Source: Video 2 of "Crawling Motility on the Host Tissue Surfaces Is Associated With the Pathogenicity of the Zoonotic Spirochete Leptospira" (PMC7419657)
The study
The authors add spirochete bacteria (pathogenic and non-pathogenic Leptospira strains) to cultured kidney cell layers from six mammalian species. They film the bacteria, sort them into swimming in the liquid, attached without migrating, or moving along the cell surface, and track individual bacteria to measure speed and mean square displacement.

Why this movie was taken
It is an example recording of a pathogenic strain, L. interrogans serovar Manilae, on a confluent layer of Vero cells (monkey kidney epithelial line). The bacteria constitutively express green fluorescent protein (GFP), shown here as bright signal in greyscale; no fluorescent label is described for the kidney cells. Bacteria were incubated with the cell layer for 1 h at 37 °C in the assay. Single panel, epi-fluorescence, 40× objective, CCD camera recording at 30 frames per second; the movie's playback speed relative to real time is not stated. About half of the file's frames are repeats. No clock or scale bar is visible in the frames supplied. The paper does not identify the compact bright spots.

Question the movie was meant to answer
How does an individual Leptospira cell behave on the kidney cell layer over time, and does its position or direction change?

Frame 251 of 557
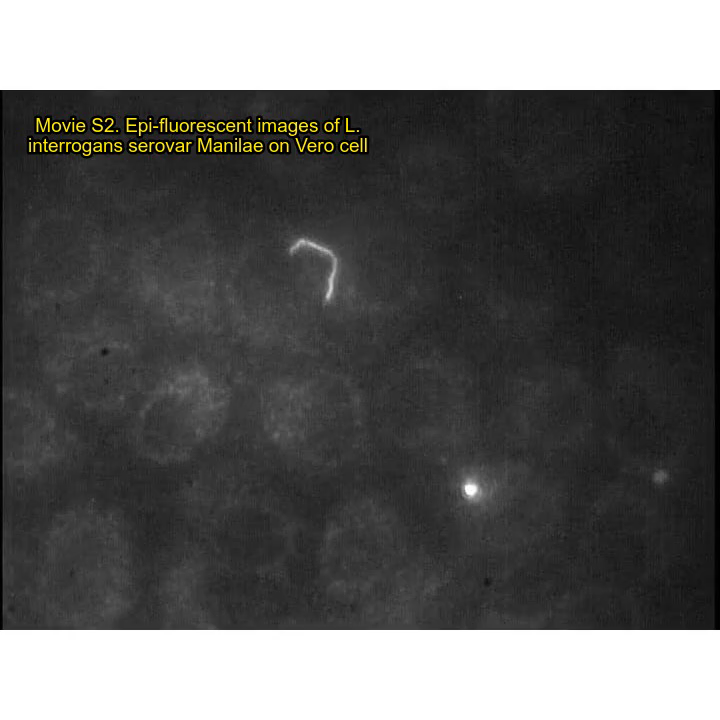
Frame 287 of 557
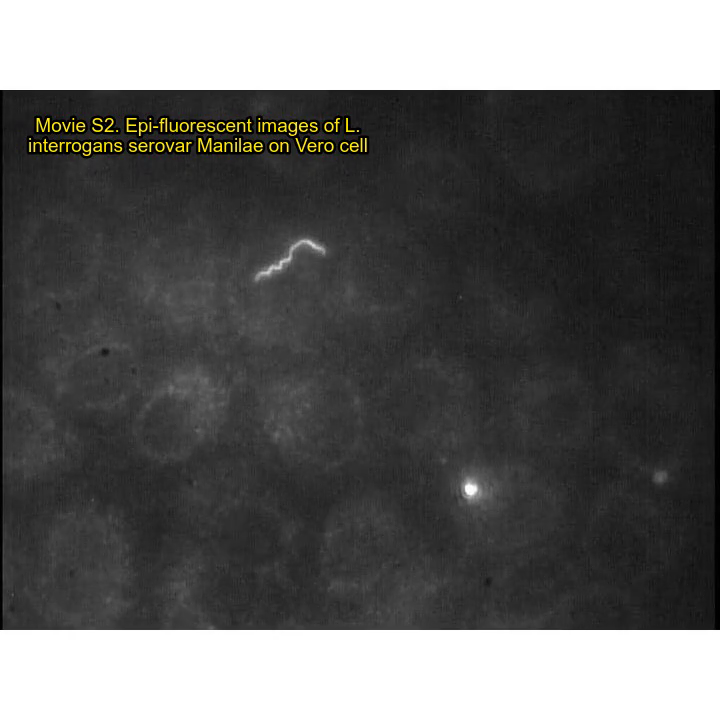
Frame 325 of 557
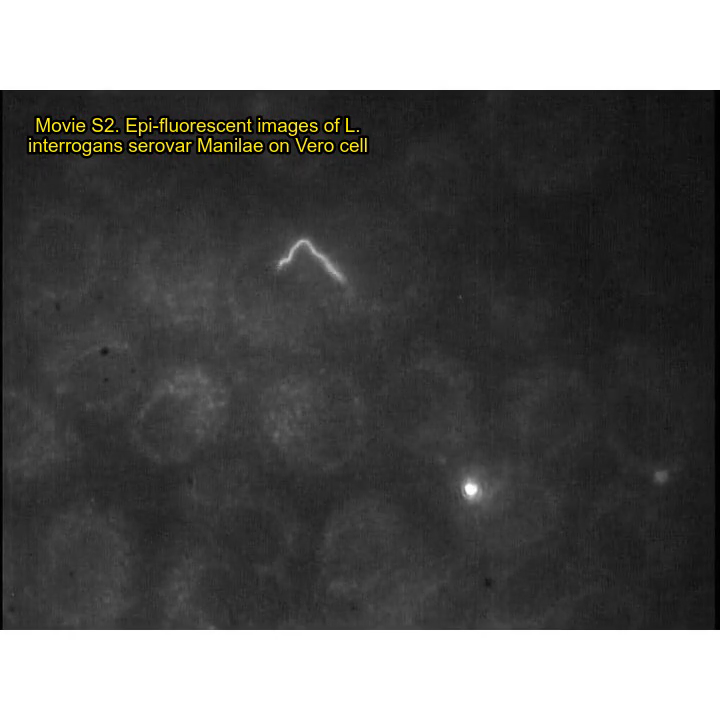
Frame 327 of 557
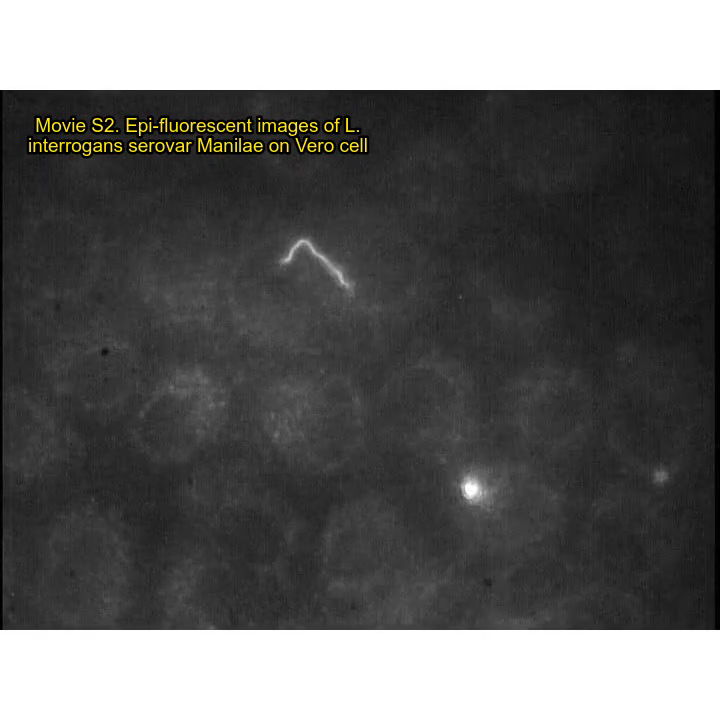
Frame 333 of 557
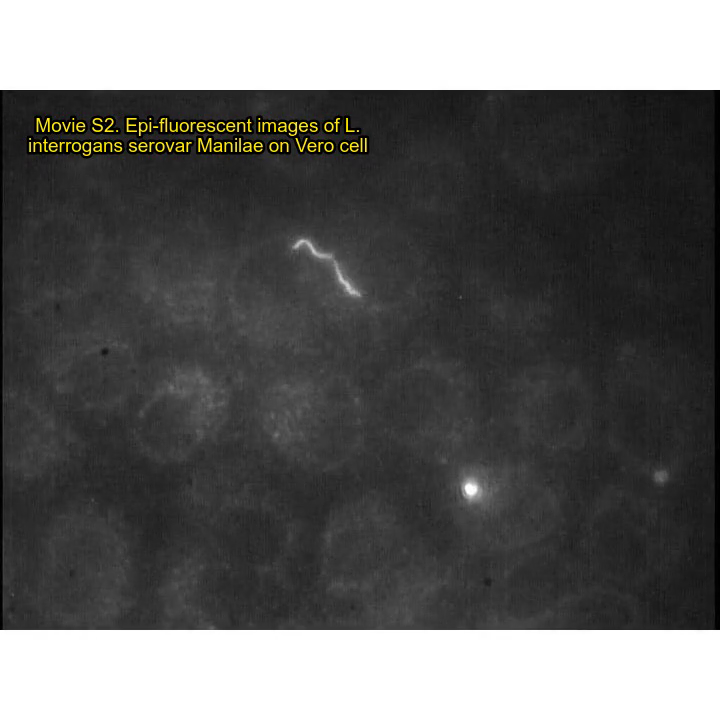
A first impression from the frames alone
Two-phase runs: fast and smooth just after reversal, then slow with a finely wavy track. Seen: right after two reversals the new leader covers roughly half a body length in about 16 frames with a smooth or nearly straight arm (223-239, 350-366). Later in the same runs a similar distance takes about twice as many frames or more, and the front becomes finely wavy (about 255-302, 366-395). The other-end-led run at 302-350 stays fast and comparatively smooth. The slower advance at 191-217 is also wavy. The notes treat pace and waves separately and do not link them. Inference: the waves may mark a gait in which a turning leading end is gripped at each swing, or a spiral end that forms with a delay after motor switching. Slow, high-drag patches of host surface could also cause both. Slow but fairly smooth stretches (16-29, 477-505) show the link is imperfect.

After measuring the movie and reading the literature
Wavy trail and slowing are not reliably linked
In one crawling corkscrew bacterium a fast smooth start followed by slow rippled crawling was clear in one of three closely traced runs and weak in a second, so the ripples and the slowing do not make one reliable gait, and what causes either is untested.

The test this claim most needs, many bacteria and a uniform surface, could not be made. Everything below is one cell in one movie; neither other movie gave a long clean run. Cause is therefore untested.

The pattern is real in one of the two quoted runs. After reversing near frame 221 the bacterium advances at 2.27 px per file frame with a nearly smooth front, then at 1.16 while laying three or so alternating bends. Repeated frames and drift do not explain it. The second run is weak: pace falls from 2.33 to 1.87 as modest ripples appear, and the slowest part, 1.14, carries few.

Does pace depend on time since reversal? Five of seven runs are slower later, in favour, but two speed up and the final two begin slow. Pooled, speed falls with time (-0.55) but follows leader position as well (0.62), and time adds nothing once position is included (-0.08). Position is not sufficient: run 1-53 was slow where later runs were fast. Position, time in run and time in movie are entangled, so I cannot say which sets the pace.

Does pace depend on ripples? Correlations are -0.89, -0.26 and 0.02 in three runs, and -0.35 pooled after position, so some association remains. Yet ripples began before the slowdown, and backing out over them was mostly faster than going in, with one overlapping value.

The ripples are stationary: in all three traced runs the body slides along the path its leader laid, in both directions. In run 221-301 crest spacing was 14, 11 and 16 px while intervals were 4, 10 and 24 frames. That speaks against gripping at a constant beat, in the single run able to test it; run 351-461 could not distinguish. It is compatible with an imprint of the curved front end or with host relief. It is no universal length, since other bends in this cell lie 22-38 px apart.

The paper, all four figures and the supplement text report mean speed, persistence and reversals, not this. The nearest opened work shows that stronger adhesion slows crawling in averages, and slip-less crawling already explains track-following. The key mechanistic paper was unavailable. What remains new is small: a regular stationary ripple in one cell whose spacing did not follow a constant beat.

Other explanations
(a) Delayed two-phase gait after switching. For: 5 of 7 runs are slower later; 1 clear and 1 weak run also become wavy. Against: 2 of 7 speed up; the last two runs start slow (1.22, 1.25); time given position -0.08. About 12%.

(b) Grip at each swing of a constantly turning end. Against: crest intervals change about six-fold with spacing 11-16 px, in one run only. Published spiral-end gyration is about 50 Hz in swimming, far above crest rate if playback is real time, which is not established. A beat that slows in proportion to speed is not excluded. About 10%.

(c) Ripples slow the cell. For: -0.89 in one run, -0.35 pooled after position. Against: ripples begin while pace is still 2.1-2.3 (245-261); 397-461 is slow with few ripples; backing out at 303-319 is 1.62-1.88, against 1.38, 1.00, 1.00, 0.62 and 1.75 going in at 261-301. The last value overlaps, so this is weak. About 15%.

(d) Host relief imposes the ripples. For: both ripple sets were laid left of x about 300 on neighbouring ground. Against: a later stretch at 397-461, further left, has few. Not tested on identical ground. About 30% for the ripples.

(e) Light exposure. For: speed-frame -0.46 and late runs slow. Against: 1-53 already slow, 303-349 among the fastest. About 15%.

(f) Repeated frames, drift or splice: not the cause at 255 or 366.

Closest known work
Nearest opened: PMC10697978. Same: crawling on kidney cells is slower with stronger adhesion, attributed to slower body rotation. Differs: strain and host averages, not changes within a run; no ripples in the passages read.

PMC8837006 (opened): slip-less crawling by cylinder rotation without direct spiral-end contribution; mentions Cox and Twigg's trails. Same: explains track-following. Differs: no ripple spacing in the passages read.

PMC7434897 (opened): helix sizes, switching at a gel border; not crawling on cells. PMC7065911 (opened): flagellar coiling shapes the ends; no tracks.

Tahara 2018 (PMC5976277) was requested but not available, so it is not excluded as prior description.

Left as new: only the regular stationary ripple, in one cell, with one run arguing against a constant beat.

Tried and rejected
RMS waviness mixed ripples with corners; replaced by the alternation count checked on synthetic shapes. Bright-spot drift window was wrong; phase correlation used. S1 and S3 automatic tracks not usable. Frames about 77-175 not used. My first draft treated the ripple spacing as fixed in general and the time-since-reversal idea as rejected; the 22-38 px bends and the 5 of 7 slower-later runs forced both to be narrowed.

